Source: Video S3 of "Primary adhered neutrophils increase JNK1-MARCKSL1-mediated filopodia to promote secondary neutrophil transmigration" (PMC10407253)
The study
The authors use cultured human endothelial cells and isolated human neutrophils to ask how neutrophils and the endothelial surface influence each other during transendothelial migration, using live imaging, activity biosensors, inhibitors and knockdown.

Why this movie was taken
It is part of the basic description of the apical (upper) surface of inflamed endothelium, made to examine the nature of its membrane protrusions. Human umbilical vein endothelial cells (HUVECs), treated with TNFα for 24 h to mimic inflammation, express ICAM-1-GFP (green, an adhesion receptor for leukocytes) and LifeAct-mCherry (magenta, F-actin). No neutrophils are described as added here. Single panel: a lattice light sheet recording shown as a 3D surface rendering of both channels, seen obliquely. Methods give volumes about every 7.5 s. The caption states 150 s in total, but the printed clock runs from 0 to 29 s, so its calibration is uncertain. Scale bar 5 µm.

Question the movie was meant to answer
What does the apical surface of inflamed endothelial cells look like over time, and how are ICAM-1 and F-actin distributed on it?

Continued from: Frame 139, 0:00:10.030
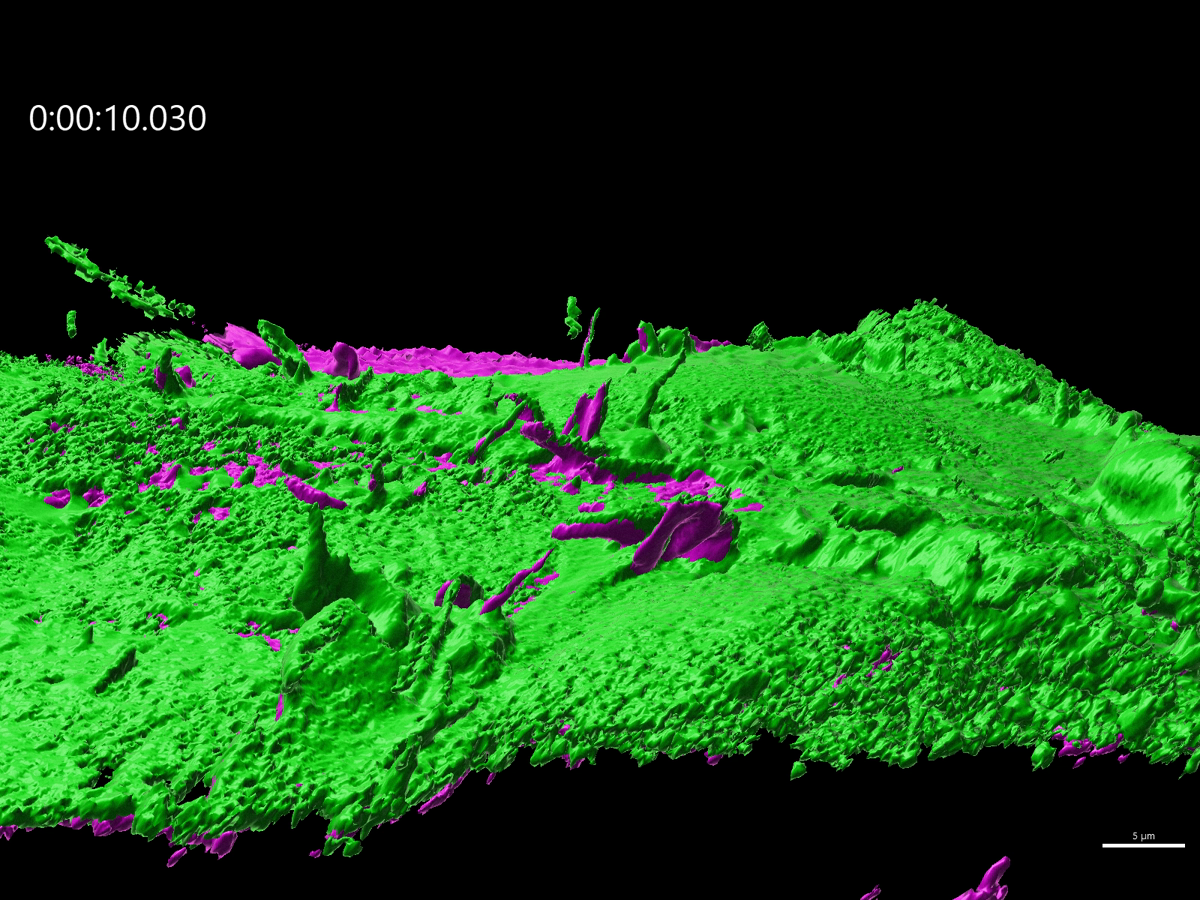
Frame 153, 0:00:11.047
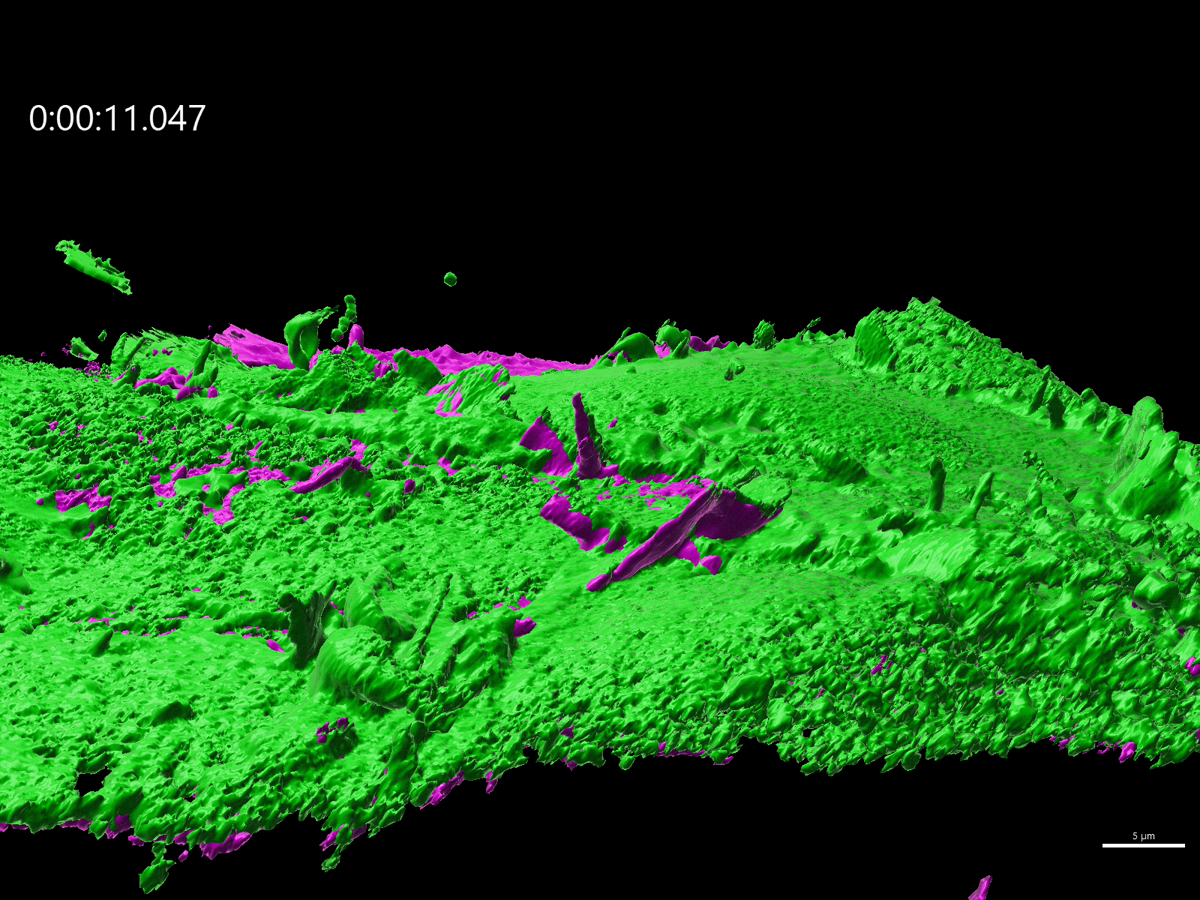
The endothelium remodels protrusions across much of its visible apical surface within one volume step (about 5–7.5 s), so this activity is not confined to the foreground site. There, the pointed remnant becomes a short, notched sheet beside curled, creased ICAM-1-coated folds. Membrane is probably being refolded before another rise, but no uptake is visible.

On the cell body's flank, the broad LifeAct-rich sheets give way to a long, oblique one whose far edge is ICAM-1-coated. A rear sheet also shows both markers in interleaved streaks. Rendering each channel alone confirms that the flank sheet carries ICAM-1 and F-actin together, with whichever lies outermost showing. The notched foreground sheet still has ICAM-1 without detectable LifeAct, so mixed and ICAM-1-only sheets coexist.

Along the actin band, thin rods are replaced by a stout, tapering projection and a small sheet, again at the same zone. The slender finger on the cell body is gone, while new ICAM-1-coated fingers and a ruffle stand up farther along the cell.

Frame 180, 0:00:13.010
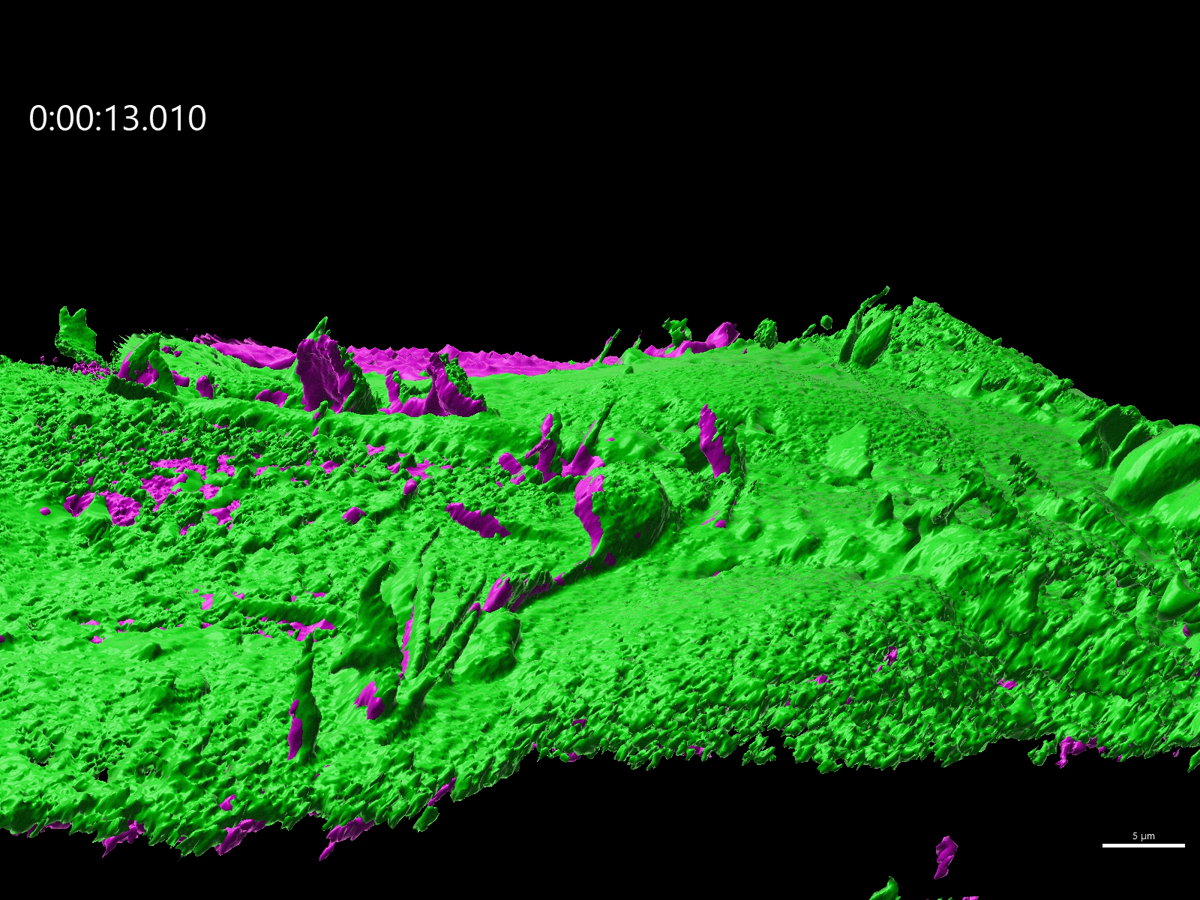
The endothelium converts folded membrane at the foreground site into finger-like protrusions over two volume steps (about 15 s if the stated interval applies). The curled folds first open into thin, pointed, ICAM-1-coated sheets, then give way to a taller blade and several long, straight fingers, some with LifeAct along the shaft or base. Actin bundles may have stiffened the sheet as ribs and remained when the web between them retracted, although new fingers could have grown there.

On the cell body's flank, the oblique LifeAct-rich sheet rises into a tall, bent one, then becomes a curved, mostly ICAM-1-coated wall with a LifeAct-rich edge. The shift in the outermost marker again fits one protrusion carrying both. A low ridge with LifeAct patches now runs from this wall toward the foreground site, so the two may share an assembly line, possibly a cell border.

At the rear, LifeAct-rich sheets with ICAM-1 at their jagged edges rise and partly persist through the second step, outlasting many neighbours.

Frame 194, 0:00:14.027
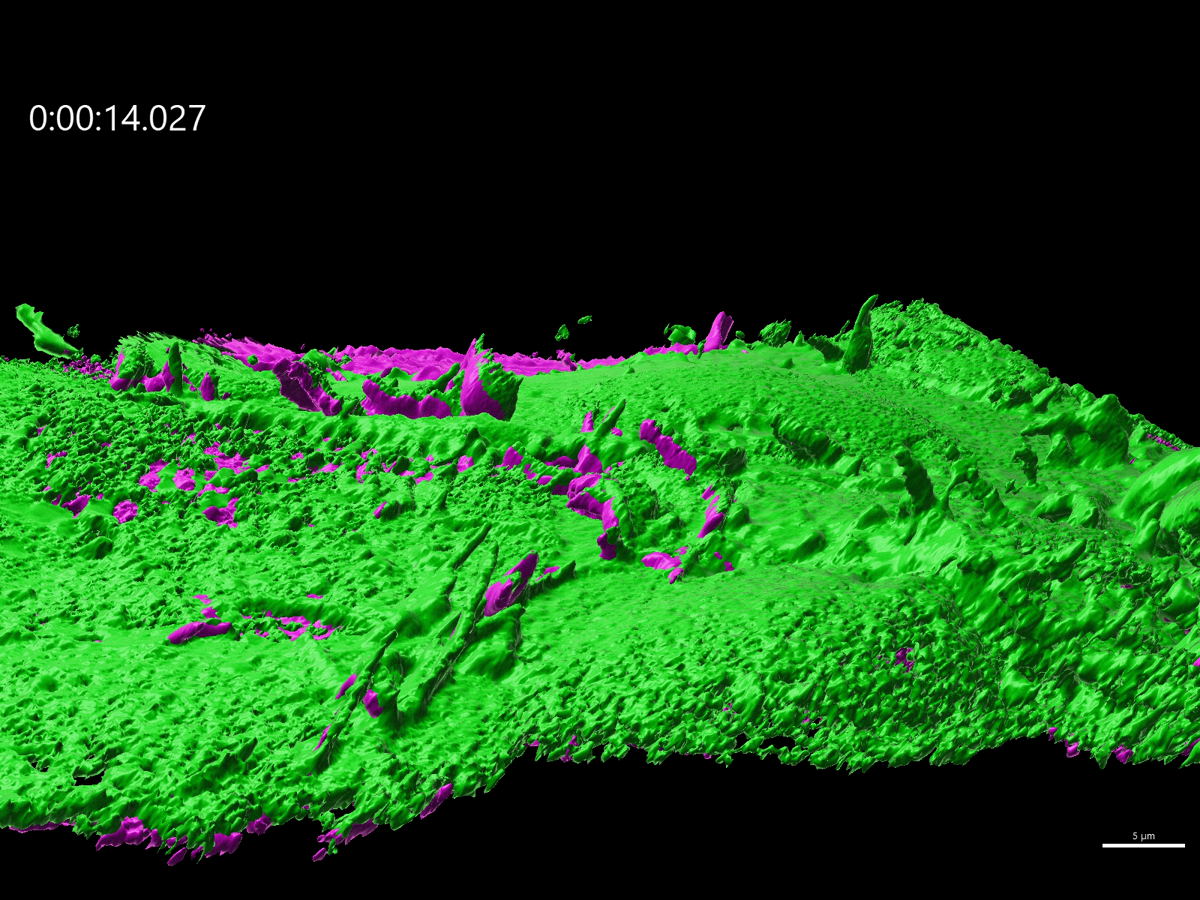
The endothelium drops its broad sheets while some slender fingers survive the same volume step (about 7.5 s if the stated interval applies). In the foreground the blade is lost, but long, ICAM-1-coated fingers remain, now leaning and roughly parallel, with LifeAct at a few points. If these are the same fingers, their outlasting the blade fits stiffer, bundled actin cores, whereas sheets need continual branched assembly or fold over when support fails.

On the cell body's flank, the curved wall breaks down into low LifeAct-rich pieces partly ringing a rough, ICAM-1-coated patch. This resembles the remains of a circular ruffle, but no internalised vesicle is visible. The low ridge joining this site to the foreground has largely gone, which weakens my suggestion that it marked a cell border; it was more likely a transient fold.

At the rear, one LifeAct-rich sheet subsides while its neighbour sharpens into a taller peak, so adjacent protrusions are not cycling in step.

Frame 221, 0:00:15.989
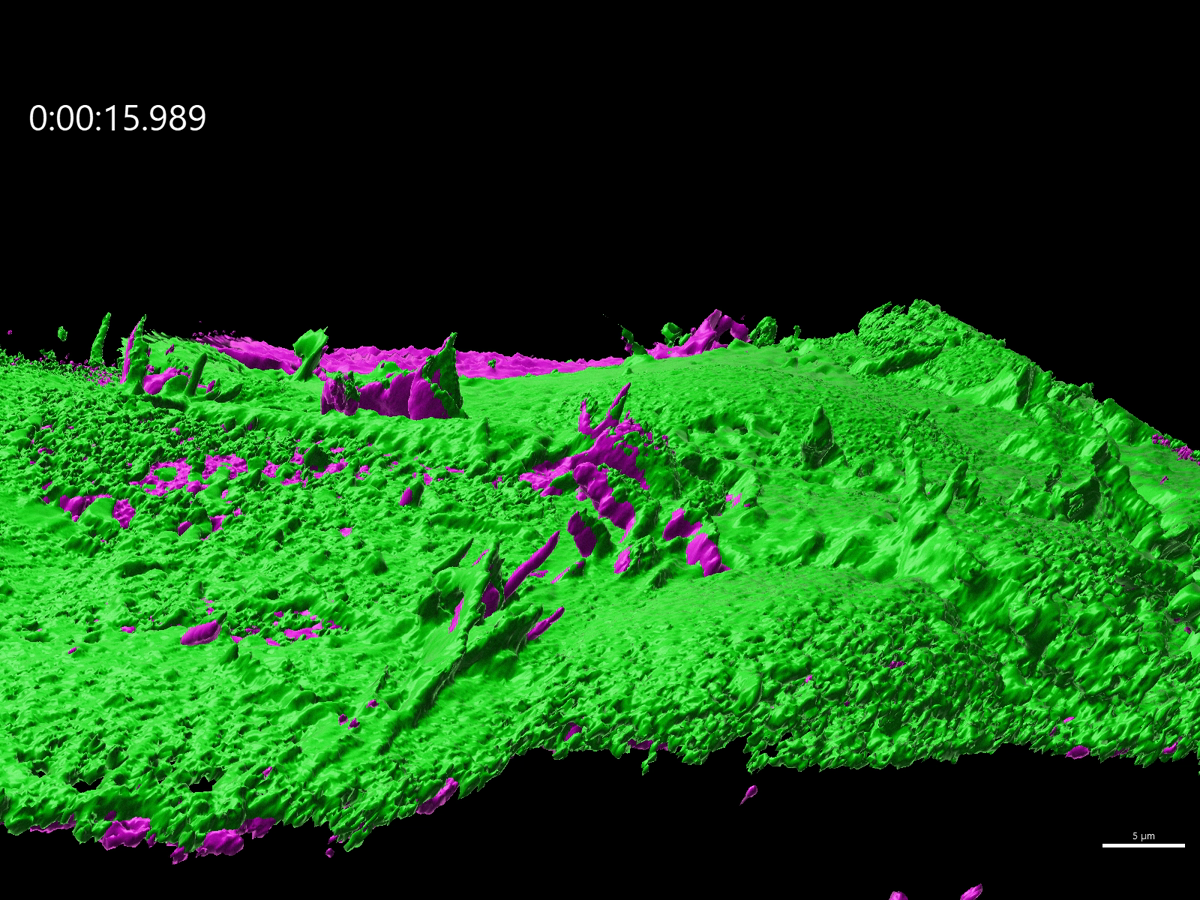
The endothelium rebuilds F-actin-rich protrusions on the cell body's flank within one volume step (about 7.5 s if the stated interval applies). The low LifeAct-rich pieces that partly ringed a rough patch are replaced by a broad, spiky LifeAct cluster and rows of stout pieces leading toward the foreground. The arc has neither closed nor simply faded, so this looks more like renewed assembly at an active site than the end of a circular ruffle, and there is still no visible uptake.

In the foreground, the long parallel fingers give way to a low, ICAM-1-coated ridge and shorter blades, with LifeAct rods extending beyond the coated parts. The fingers may have toppled and merged into a fold, or retracted as a new one formed. Their advantage over the blade was therefore brief, which tempers my suggestion of stiffer cores.

At the rear, the sharp LifeAct peak becomes a broader, scalloped sheet with an ICAM-1-coated edge, while the tall finger on the cell body's crest disappears.

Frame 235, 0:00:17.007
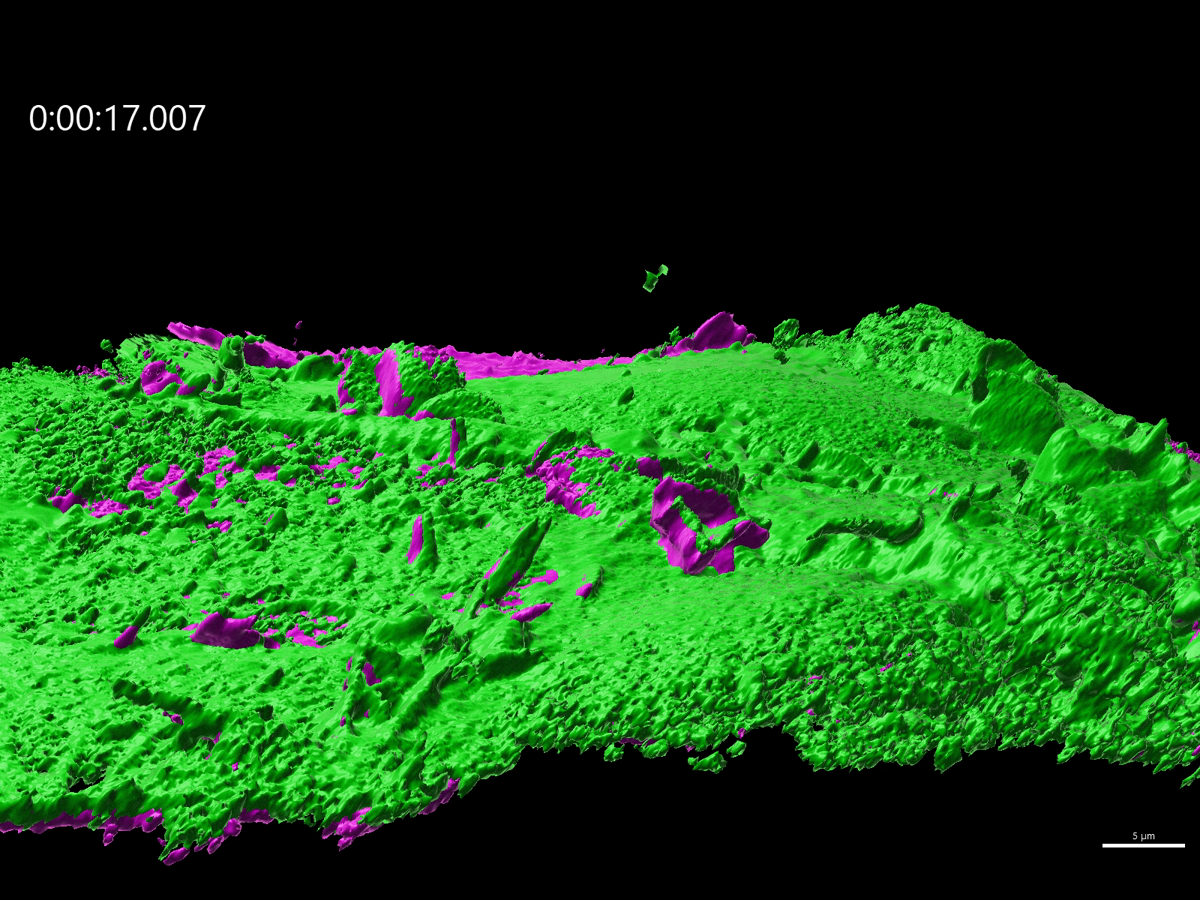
The endothelium gathers F-actin on the cell body's flank into a ring-like ruffle over two volume steps (about 10–15 s). The spiky LifeAct cluster and rows first resolve into a flat patch and two stout upright pieces. The pieces then give way to a LifeAct-rich wall around an ICAM-1-coated opening. This revives the circular-ruffle reading I played down in my last note. A macropinocytic cup is possible, but the opening remains and no uptake is visible.

In the foreground, a LifeAct-rich sheet with finger-like tips rises beside the ridge, then is replaced by a leaning, mostly ICAM-1-coated blade as the ridge breaks into low folds. LifeAct rendered alone fills that blade too. At the rear, a sheet striped with both markers becomes a rounded, mainly ICAM-1-coated one, again fitting shared protrusions.

Broad ICAM-1-coated sheets also rise on the cell body's far slope, and here LifeAct rendered alone shows little or nothing of matching shape. Large ruffles are therefore not limited to F-actin-rich sites. Some actin is presumably present but too sparse to detect, or these sheets belong to an overlapping cell with little LifeAct.

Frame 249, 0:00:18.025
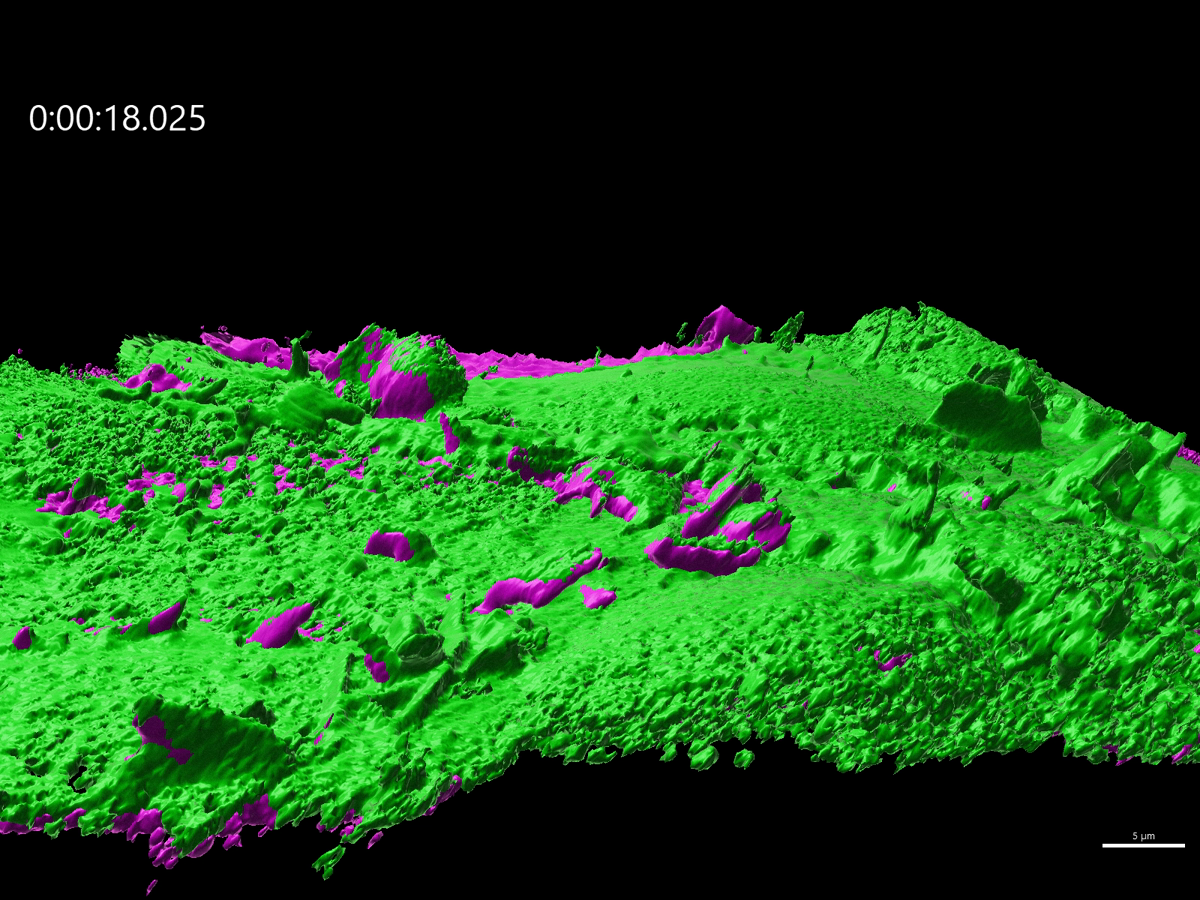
The endothelium breaks up its ring-like ruffle within one volume step (about 7.5 s if the stated interval applies). The LifeAct-rich wall on the cell body's flank becomes a low arc with oblique, roughly parallel rods behind it. The ring opens rather than visibly closing, which again weakens the macropinocytic reading, although closure between volumes could be missed. The rods may be ribs left as the wall came apart, or new bundles.

New protrusions form as others fall. A broad, ICAM-1-coated sheet with a LifeAct patch rises near the front edge, where there were only low folds. The leaning foreground blade is replaced by a low LifeAct-rich ridge, perhaps its collapsed base, and a small pocket appears beside it. On the far slope, one broad sheet persists in altered form while its neighbour gives way to low folds and pointed fingers, so these ICAM-1-dominated ruffles also turn over quickly. The rear sheet stays up with both markers in adjoining patches, again fitting a shared protrusion.

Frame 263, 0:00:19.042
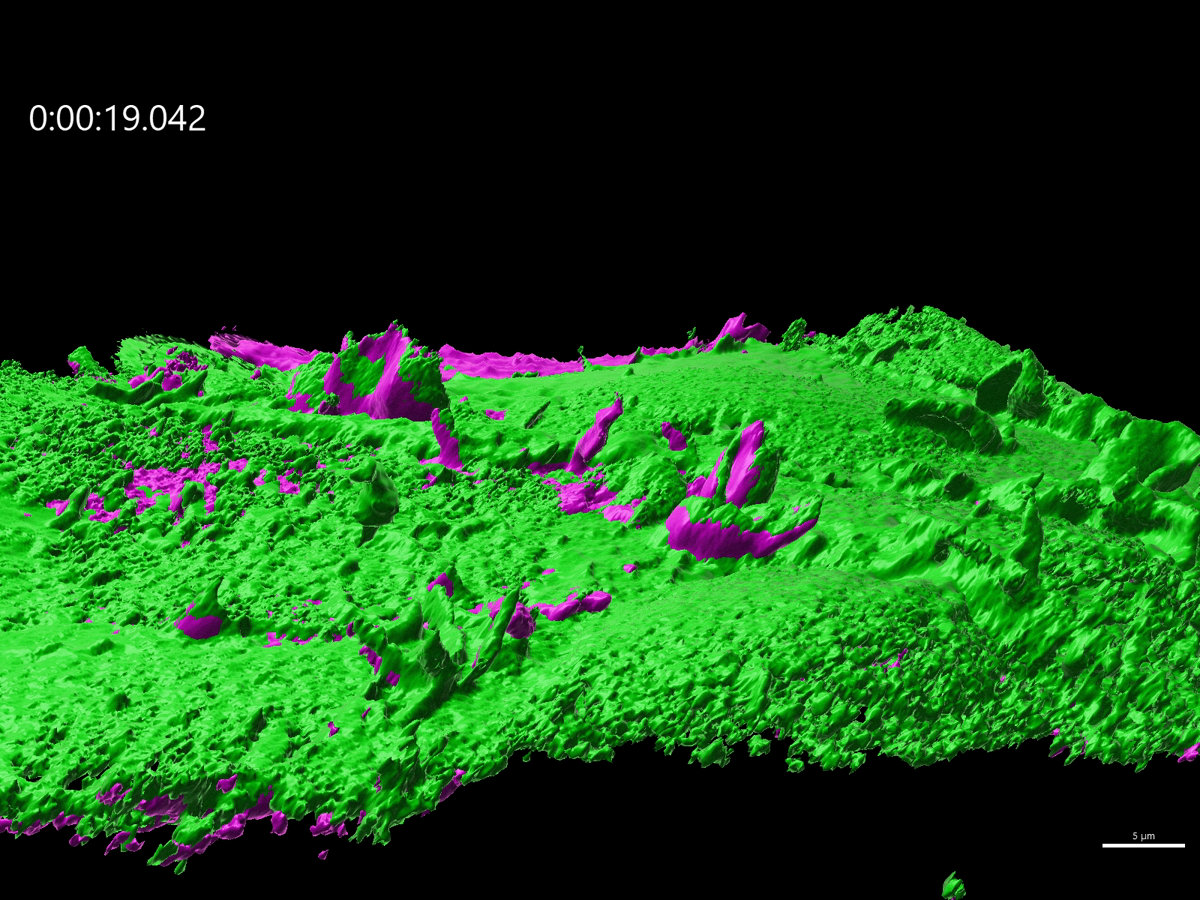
The endothelium re-erects the flank ruffle it had just lowered, within one volume step (about 7.5 s if the stated interval applies). The low LifeAct-rich arc becomes a taller crescent with ICAM-1 along its top. Behind it, the oblique rods are replaced by an upright blade carrying LifeAct and ICAM-1 side by side. The break-up I described was therefore a brief dip at a site still primed for actin assembly, and the rods may have been ribs of a sheet rather than debris. The crescent stays open, with no visible uptake.

In the foreground, the small pocket gives way to a cluster of upright ICAM-1-coated blades and fingers, while the LifeAct ridge beside it shrinks to fragments. A nearby pointed projection shows LifeAct at its base and ICAM-1 toward its tip, again fitting one protrusion carrying both.

Elsewhere, the broad front-edge sheet is lost after a single volume, and the far-slope sheet drops to a low, curled fold. The rear sheet remains standing, now more pointed and more LifeAct-rich, so ruffle lifetimes differ widely.

